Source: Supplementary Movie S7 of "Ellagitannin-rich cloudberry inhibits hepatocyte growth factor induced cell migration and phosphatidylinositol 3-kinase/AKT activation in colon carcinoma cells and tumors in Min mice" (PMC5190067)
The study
The authors treat two human colon adenocarcinoma cell lines, HT29 and HCA7, with hepatocyte growth factor (HGF), with or without an ellagitannin-rich cloudberry extract, and film cell scattering and scratch wounds. They also examine signalling from the HGF receptor Met.

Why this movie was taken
It belongs to the scratch wound assays. A confluent layer of HT29 cells on fibronectin-coated plastic was scratched with a 10 µL pipette tip, rinsed, and kept in growth medium with 40 ng/mL HGF and 5 µL/mL cloudberry extract. Single-panel phase-contrast view, 20X objective, no fluorescent markers; the dark horizontal band is the scratch, with cells above and below. Images were taken every 5 min for about 16 h (about 190 frames). No clock or scale bar is visible.

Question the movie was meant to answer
How do the wound edges and the wound area behave over time under this treatment?

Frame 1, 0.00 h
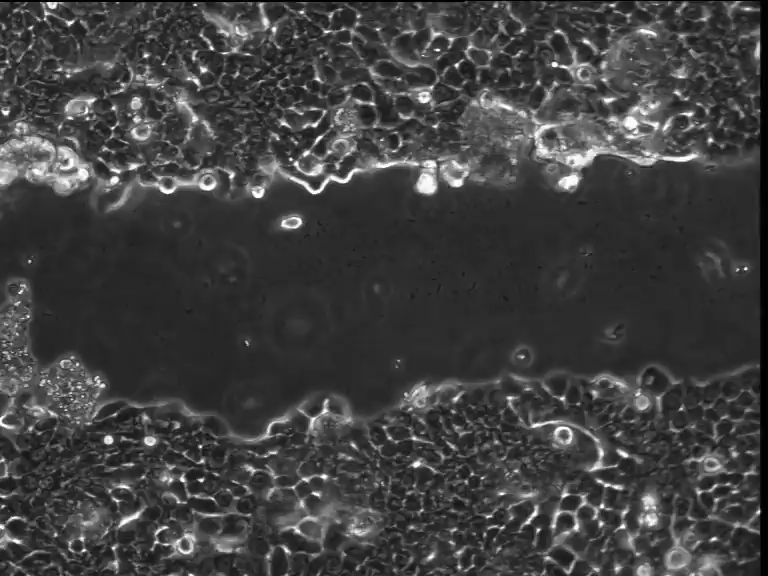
Two facing sheets of human colon carcinoma cells, most likely HT29, border a strip of substrate that the pipette tip has just stripped bare. Within each sheet the cells are tightly packed polygons, as expected for epithelium held together by cadherin junctions. In such sheets, losing neighbours on one side normally prompts edge cells to extend Rac-driven, Arp2/3-based lamellipodia, grip fibronectin through integrins and pull the followers along through their junctions. HGF amplifies this: it activates the receptor tyrosine kinase Met, which signals through the Ras–ERK and PI3K pathways to raise motility and loosen junctions, and HT29 colonies are known to scatter in response (PMC4059965). The experiment asks whether the sheets still advance when cloudberry ellagitannins, if present here, accompany HGF; these polyphenols bind proteins and could blunt Met signalling.

For now the sheets look freshly injured and not yet migrating. The gap spans roughly ten cell diameters and is nearly cell-free. Much of the upper margin is thick and refractile, with rounded cells attached, suggesting that the scrape lifted or contracted it; the lower margin is flatter and gently scalloped. The granular clumps beside the lower sheet show no cell outlines. Similar clumps lie in the study's other cloudberry-treated wound but not in its two HGF-only wounds, so they are probably aggregated extract, although scrape debris could be mixed in. No broad lamellipodia are evident, so this is the baseline for judging later advance.

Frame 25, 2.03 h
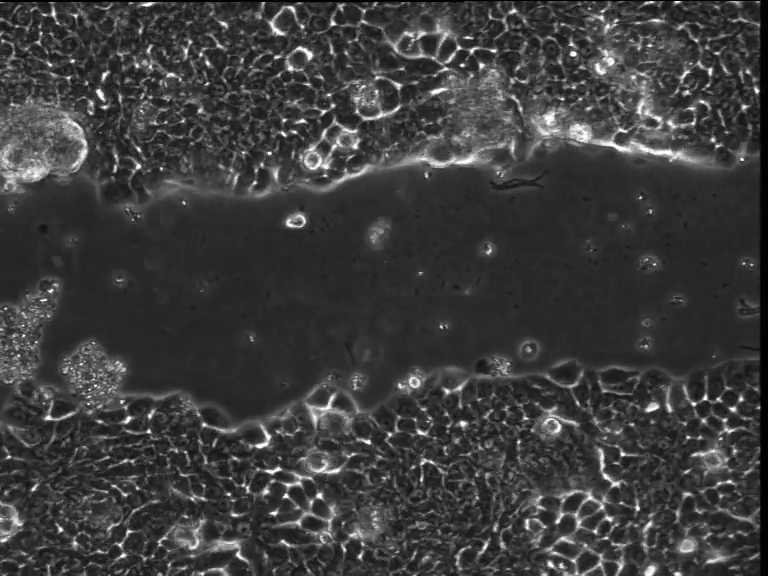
Over the first two hours the sheets mainly repair their torn margins and gain little ground. Once slight field drift is allowed for, the lower front has hardly advanced, and the wound keeps about 95% of its width. The upper sheet's ragged, bead-studded edge becomes a smoother, continuous contour. Some rounded cells disappear from it, while at least one flattens into the margin by about two hours, implying that it survived and regained adhesion. Smoothing along a line this long probably reflects shared tension, perhaps an actomyosin cable linked through cadherins, although re-spreading of folded tissue would look similar.

At the far end of the upper margin, separate refractile bodies have merged into a smooth dome, as expected if cohesive cells compact by cell–cell adhesion. The granular clumps beside the lower sheet stay granular and do not spread, consistent with inert aggregate rather than tissue. Some lower-edge cells look flatter and broader, but no leader cells have emerged and no cells scatter. This early lag cannot be credited to the extract: post-scratch recovery alone could explain it, and the study's HGF-only HT29 wound also loses only about a tenth of its area in its first two hours.

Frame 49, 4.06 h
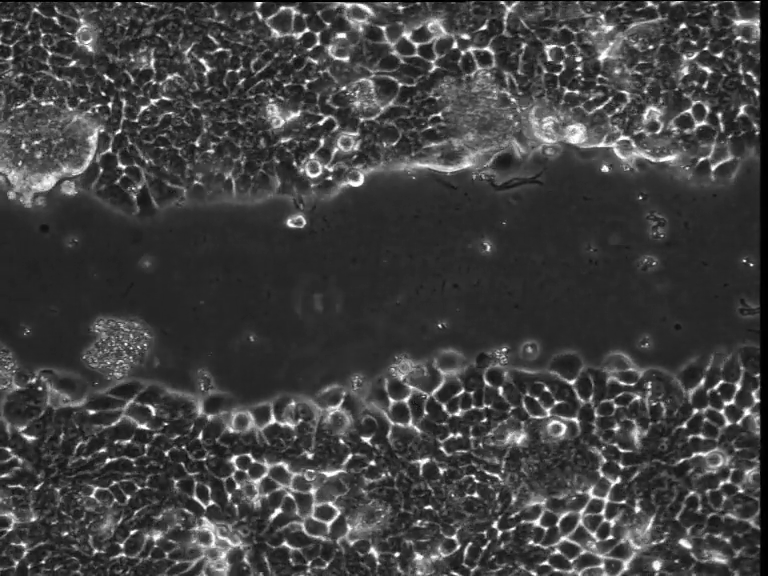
Both sheets now advance as cohesive fronts, ending the near-stationary recovery phase, and the gap narrows by about a tenth. The lower front gains roughly half to one cell diameter over two hours, most in its concave bay, while the upper sheet gains less and its thick, refractile middle stretch barely moves. The faster filling of the bay fits line tension flattening a curved margin together with crawling, though neither can be resolved here. Thin, low-contrast fringes along flatter parts of the upper margin are probably lamellipodia.

Several rows back, many cells show broader, clearer outlines, suggesting that a crowded sheet is spreading toward free space, although focus could contribute. Junctions evidently hold: no cell leaves either front, so HGF-type scattering is not visible.

The granular clump rests beside the lower sheet until about 3.6 h, then lifts and turns into the gap within about ten minutes before settling again. Cells do not move that fast, so it is probably loosely held material shifted by fluid as its last attachment gave way. The upper dome bulges slightly along the wound and bears small rounded bodies, without clearly spreading.

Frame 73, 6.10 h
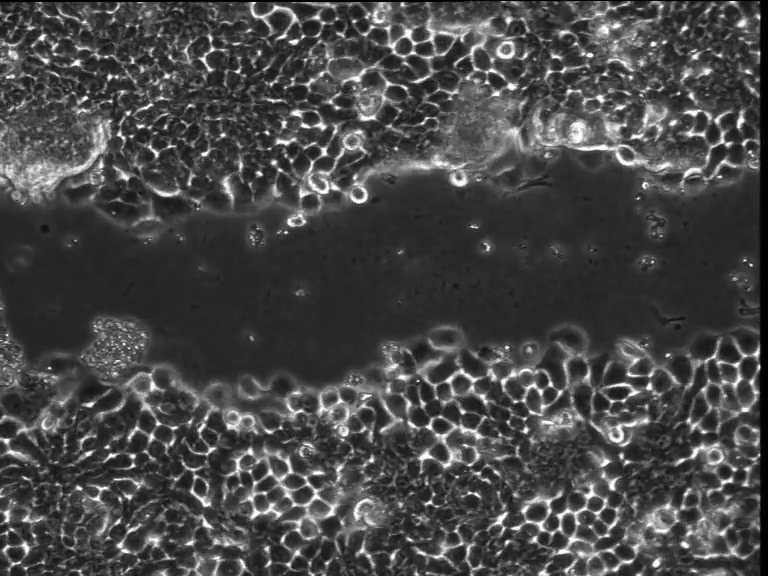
Both sheets now close the wound at its fastest pace, as crawling takes over from repair. The gap narrows by about a seventh in two hours. The lower front gains about half to one cell diameter, and the upper sheet's intact stretch beside the dome gains about as much; only the thick, refractile middle of the upper margin barely moves, so damage there, rather than a general failure of that sheet, probably holds it back. Individual edge cells push broad, low-contrast lobes past their neighbours at both fronts, and some cells behind the lower ones elongate toward the gap. This looks like early leader behaviour, probably lamellipodial crawling on fibronectin with pulling through junctions, since the leading cells stay attached. Clear polygonal outlines now extend many rows deep in both sheets, supporting the idea that crowded cells are spreading, though focus may add to it.

Flat cells also emerge below the thick middle stretch, so this edge may be restarting from beneath the damaged tissue.

Just behind the lower front, two rounded cells become pairs between about 5.1 and 5.8 h, most likely mitoses. Proliferation therefore continues, but so few divisions cannot explain the advance. HGF-type scattering remains absent.

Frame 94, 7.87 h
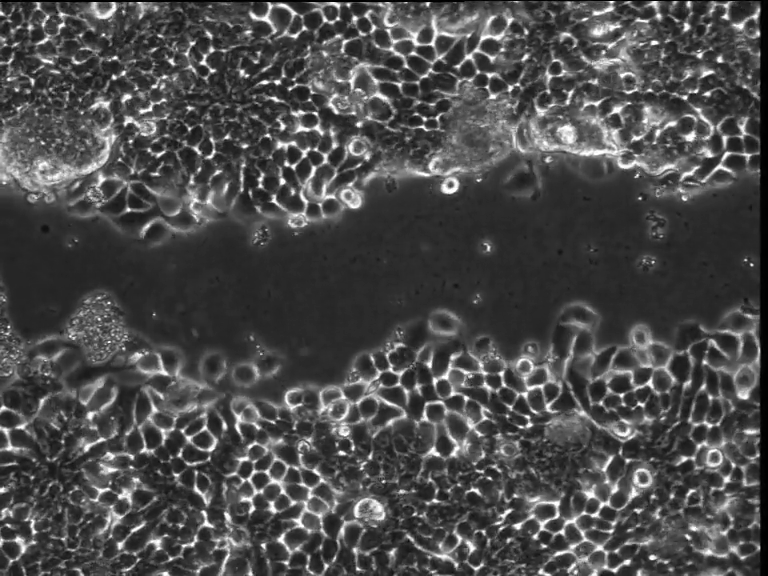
The lower sheet takes the lead, advancing through leader cells rather than as an even front. The broadest lobe seen earlier becomes a finger: one flattened cell gains about a cell diameter, with elongated followers aligned behind it. This supports leader-type crawling with junctional pulling. In other epithelia, Rac-driven lamellipodia and integrin adhesions supply the traction; neither is resolved here. The gap narrows by roughly another eighth.

In the bay, several edge cell bodies move ahead of the compact cells, separated from them by a thin, low-contrast band. That band is probably stretched cytoplasm, so junctions may be loosening under HGF, but clear scattering is still absent. Cells beside the granular clump also stretch, and the clump shifts with them as a passive load.

The upper sheet slows to about a quarter of a cell diameter, in patches: flat cells creep out beside the dome and one emerges beneath the otherwise stalled thick stretch. The earlier rounded pair behind the lower front flattens back by about 6.9 h, supporting mitosis; a similar pair appears near the upper front at 7.6 h.

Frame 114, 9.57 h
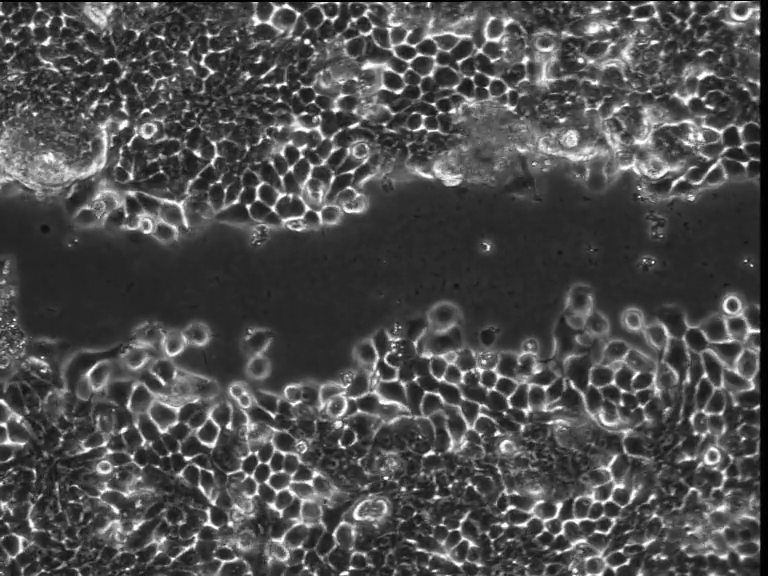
Closure slows, and what progress there is comes mainly from leading cells of the lower sheet rather than an even front. Beside the bay, cell bodies gain about one cell diameter, while the compact front at its base hardly moves. Two bodies ahead of the bay regroup as a pair well in front of their neighbours. Thin lines trail behind forward bodies at times, possibly retraction fibres or stretched cytoplasm. This is the strongest hint yet of HGF-type junction loosening, but a faint, flat lamella could still join them to the sheet. The earlier finger advances by roughly half a cell, and its tip becomes rounder and narrower.

The granular clump detaches between 8.72 and 8.97 h, too abruptly for crawling, supporting loosely held, inert material. Its loss exposes a broad, flat cell margin, probably a lamella.

The upper sheet gains little: one cell beside the dome protrudes, then partly withdraws, showing that protrusion need not become advance. More flat cells emerge below the thick stretch. One rounded cell at each front becomes a pair, probably further mitoses.

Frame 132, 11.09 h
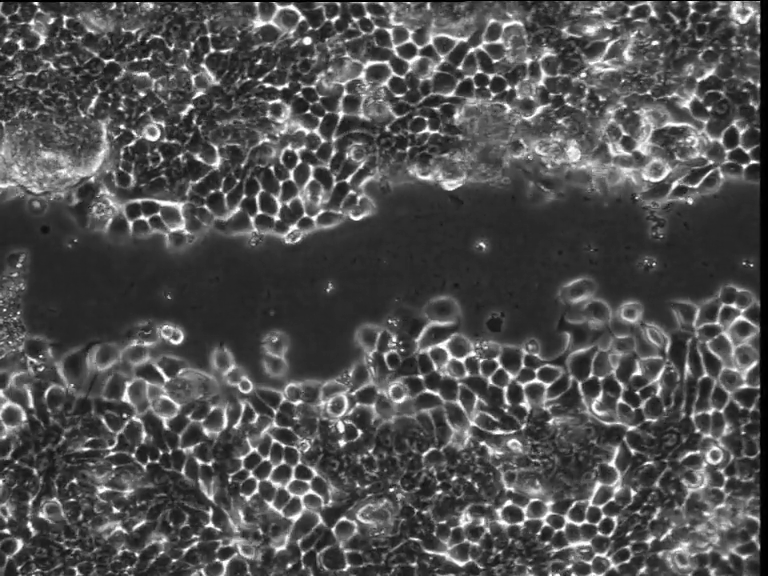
Closure continues at a moderate rate, below its earlier peak, while division and regrouping reshape the leading edges. Much of the compact lower front gains little, and the pair ahead of the bay slides sideways rather than forward. Its two cells close up along a distinct shared boundary, so HGF has not abolished mutual adhesion, and the earlier hint of scattering remains weak.

Beside the bay, a leading cell rounds at about 9.8 h and appears as two by 11.09 h, most likely mitosis. Its neighbour separates by about 10.3 h, shifts along the front, elongates and reaches the sheet near the bay, perhaps because the rounding cell gave up part of their contact. Another rounded edge cell becomes two between 10.07 and 10.33 h; its daughters flatten, adding to a local advance of roughly one cell diameter. Division thus contributes to the edge locally, although crawling probably still drives most of the closure.

The upper sheet gains up to half a cell in places. Its ragged patch beside the dome becomes a compact block, consistent with cadherin-based cohesion, while the thick stretch stays stalled.

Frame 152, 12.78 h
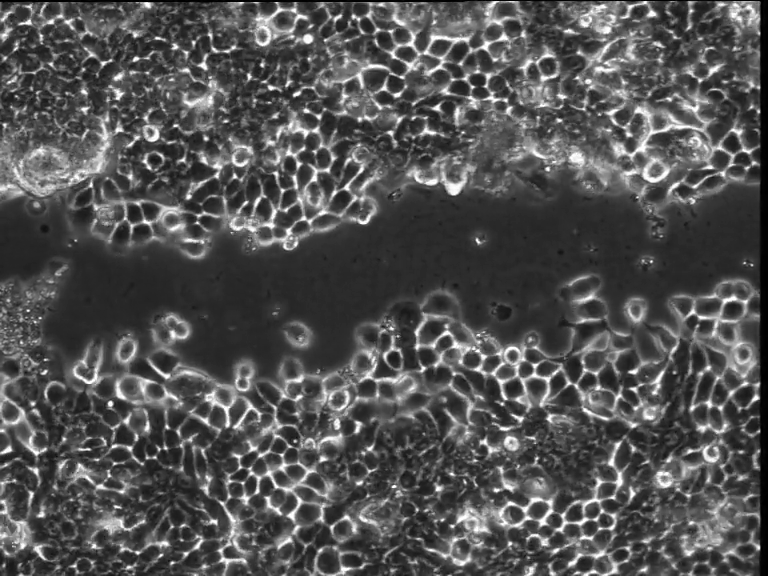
The lower sheet's leading edge now breaks up locally instead of pushing forward, and closure drops to its slowest pace since the initial lag. Beside the granular mass, a broad flat lobe and elongated cell linking several edge cells gives way between about 12.2 and 12.5 h to separate compact bodies. Ahead of the bay, the paired cells part between about 11.3 and 11.9 h: the trailing one rounds and settles against the sheet, while the other slides sideways by about a cell diameter with little forward gain and no visible link behind it. This strengthens the earlier hint that HGF loosens junctions. However, these cells are rounded rather than well spread, so failed adhesion or retraction could also explain it. The two cells at the finger's tip stay joined and keep thin processes to the sheet, so loosening is partial.

Division continues at both fronts: a lower-edge cell round at 11.34 h becomes two-lobed by 12.19 h, and an upper one stays round until 12.53 h, then shows smaller bodies, probably daughters.

The upper block gains up to half a cell as flat cells fill in toward the dome. The granular mass moves further into the gap, probably as passive material.

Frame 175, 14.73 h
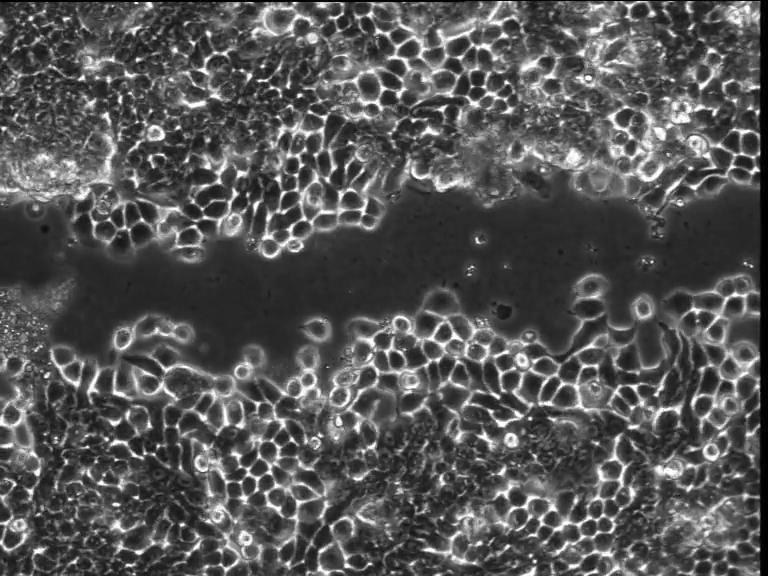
The lower sheet partly regathers the cells it had let loose, while closure stays slow. Beside the granular mass, the compact bodies flatten into wedge-shaped cells in contact with one another and the sheet by about 14.4 h. The cells further out stretch into an arched chain, tethered to the sheet at one end. This weakens the previous note's reading of junction loss: much of that break-up was reversible, probably retraction followed by renewed spreading and cadherin contact. HGF may make contacts more dynamic without producing lasting scatter here. In the bay, the separate cell mostly shifts sideways, and another moves out behind it.

Around the finger's two-celled tip, which hardly advances, smooth concave edges span to the sheet, as expected if contractile actin arcs hang between adhesions; tension may be restraining these leaders.

Division continues: a rounded cell in the upper block becomes two by about 13.5 h, and another at the base of the bay by 14.7 h.

The upper front gains little, although a broad flat cell emerges beside the stalled stretch. The dome flattens abruptly after 14.39 h, more like collapse of thick tissue than crawling.

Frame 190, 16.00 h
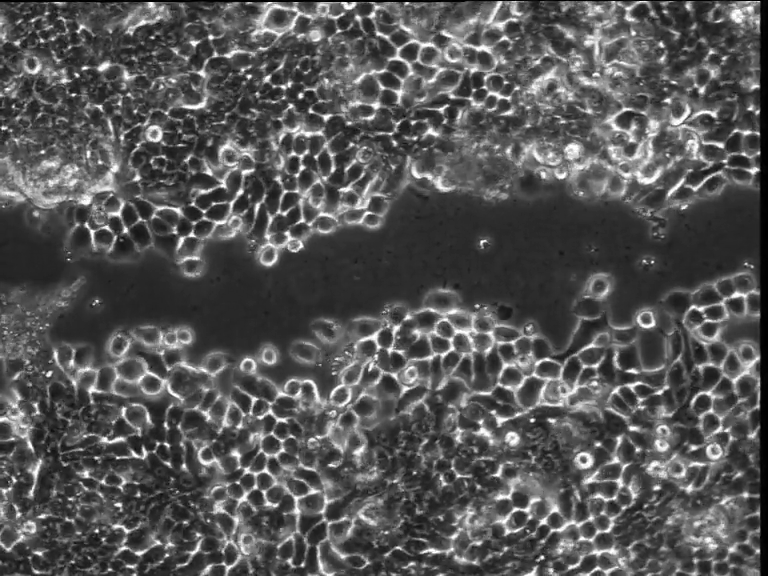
The wound stays open at 16 h: the sheets still cohere but hardly gain ground, leaving a gap of roughly three to five cell diameters, a little over 40% of its starting width. Near the granular mass, the arched chain settles against the sheet and the wedge cells behind it become rounder, closing the space between them, which further supports reversible loosening. The bay cells mostly slide sideways, remaining rounded and poorly spread, so persistent motility is not producing efficient advance.

The finger's two-celled tip holds position, still joined to the sheet by smooth, concave edges that suggest contractile restraint. Beside it, a cell with short processes rounds up sharply by about 15.4 h and stays round, probably entering mitosis, though losing adhesion would look similar. Deeper in the lower sheet, a rounded cell becomes two by 15.75 h, most likely a division.

In the upper sheet, one flat edge cell rounds and juts out about half a cell; the thick stretch stays stalled. In the study's HGF-only HT29 wound, by contrast, many cells detach into the gap and its clear area is nearly gone by about 11 h. The slower, more cohesive closure here fits blunted Met signalling, but crowding and damaged margins could also limit it, and one film of each cannot separate these.

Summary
A scratch frees one side of each carcinoma sheet. In known epithelia, edge cells then crawl on fibronectin and pull followers through cadherin junctions, while HGF–Met signalling raises motility and loosens contacts.

For about 2 h these sheets mostly repaired torn margins. By 4.06 h both advanced cohesively. Closure was fastest from about 2 to 8 h, at roughly half a cell diameter per hour for both edges together. Both sheets contributed up to about 6 h; leader-like cells of the lower sheet, with probable lamellipodia, led afterwards. Closure slowed after about 8 h and further after 11 h. Between 12.2 and 12.5 h some lower-edge cells separated, but many regained contact by 14.4–16 h, so lasting scatter was limited.

Over 16 h the intact upper block beside the dome gained nearly three cell diameters, about as much as the lower cells facing it, while the thick upper stretch lagged throughout. Divisions continued in both sheets, but crawling and spreading probably supplied most of the advance. Met activity, traction and junction proteins were not visible.

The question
Largely answered for behaviour. Both edges advance while largely cohesive, unevenly, after a lag, and the wound does not close. Away from the granular clumps, the gap falls to about 95% of its starting width at 2.03 h, 85% at 4.06 h, 74% at 6.10 h, 60% at 9.57 h, 51% at 12.78 h and 43% at 16.00 h.

The HGF-only HT29 wound of the same study closes far more: clear area about 71% at 4.06 h, 23% at 7.87 h, 10% at 9.57 h and about 3% by 11 h, with many cells detaching into the gap. The lag is similar, so the difference lies in the migration phase. If this movie is the cloudberry-treated HT29 wound, as its file order, cells and granular clumps suggest, extract accompanies slower closure and less scatter. This is one film each, with different starting widths and edge damage and no untreated or extract-only comparison, and neither film shows Met.

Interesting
1. Edge cells separate, then many rejoin, while several forward cells stay rounded (12.78–16.00 h). HGF-only cells instead scatter into the gap. Contacts here may be dynamic but adhesion to fibronectin weak. The rejoining is fairly certain, the cause is not. Image E-cadherin and paxillin live, with Met inhibitor or extract alone.

2. Cells round up and become pairs at the leading edge (9.8–13.5 h). Division may add edge cells locally, yet rounding may also release neighbours and interrupt traction. Mitosis is likely, its effect on closure uncertain. Use a histone reporter and compare closure with proliferation blocked.

3. The thick, refractile upper stretch stays nearly stalled while flat cells emerge beside or beneath it, and granular clumps lie in both cloudberry-treated wounds but in neither HGF-only wound. Damaged tissue may restrain the front, and aggregated extract might bind HGF or matrix proteins, so slow closure need not mean a blocked receptor. The lag and the clumps are clear; both explanations are guesses. Compare scratches with removable-barrier gaps, and filtered with unfiltered extract, measuring free HGF and Met phosphorylation.

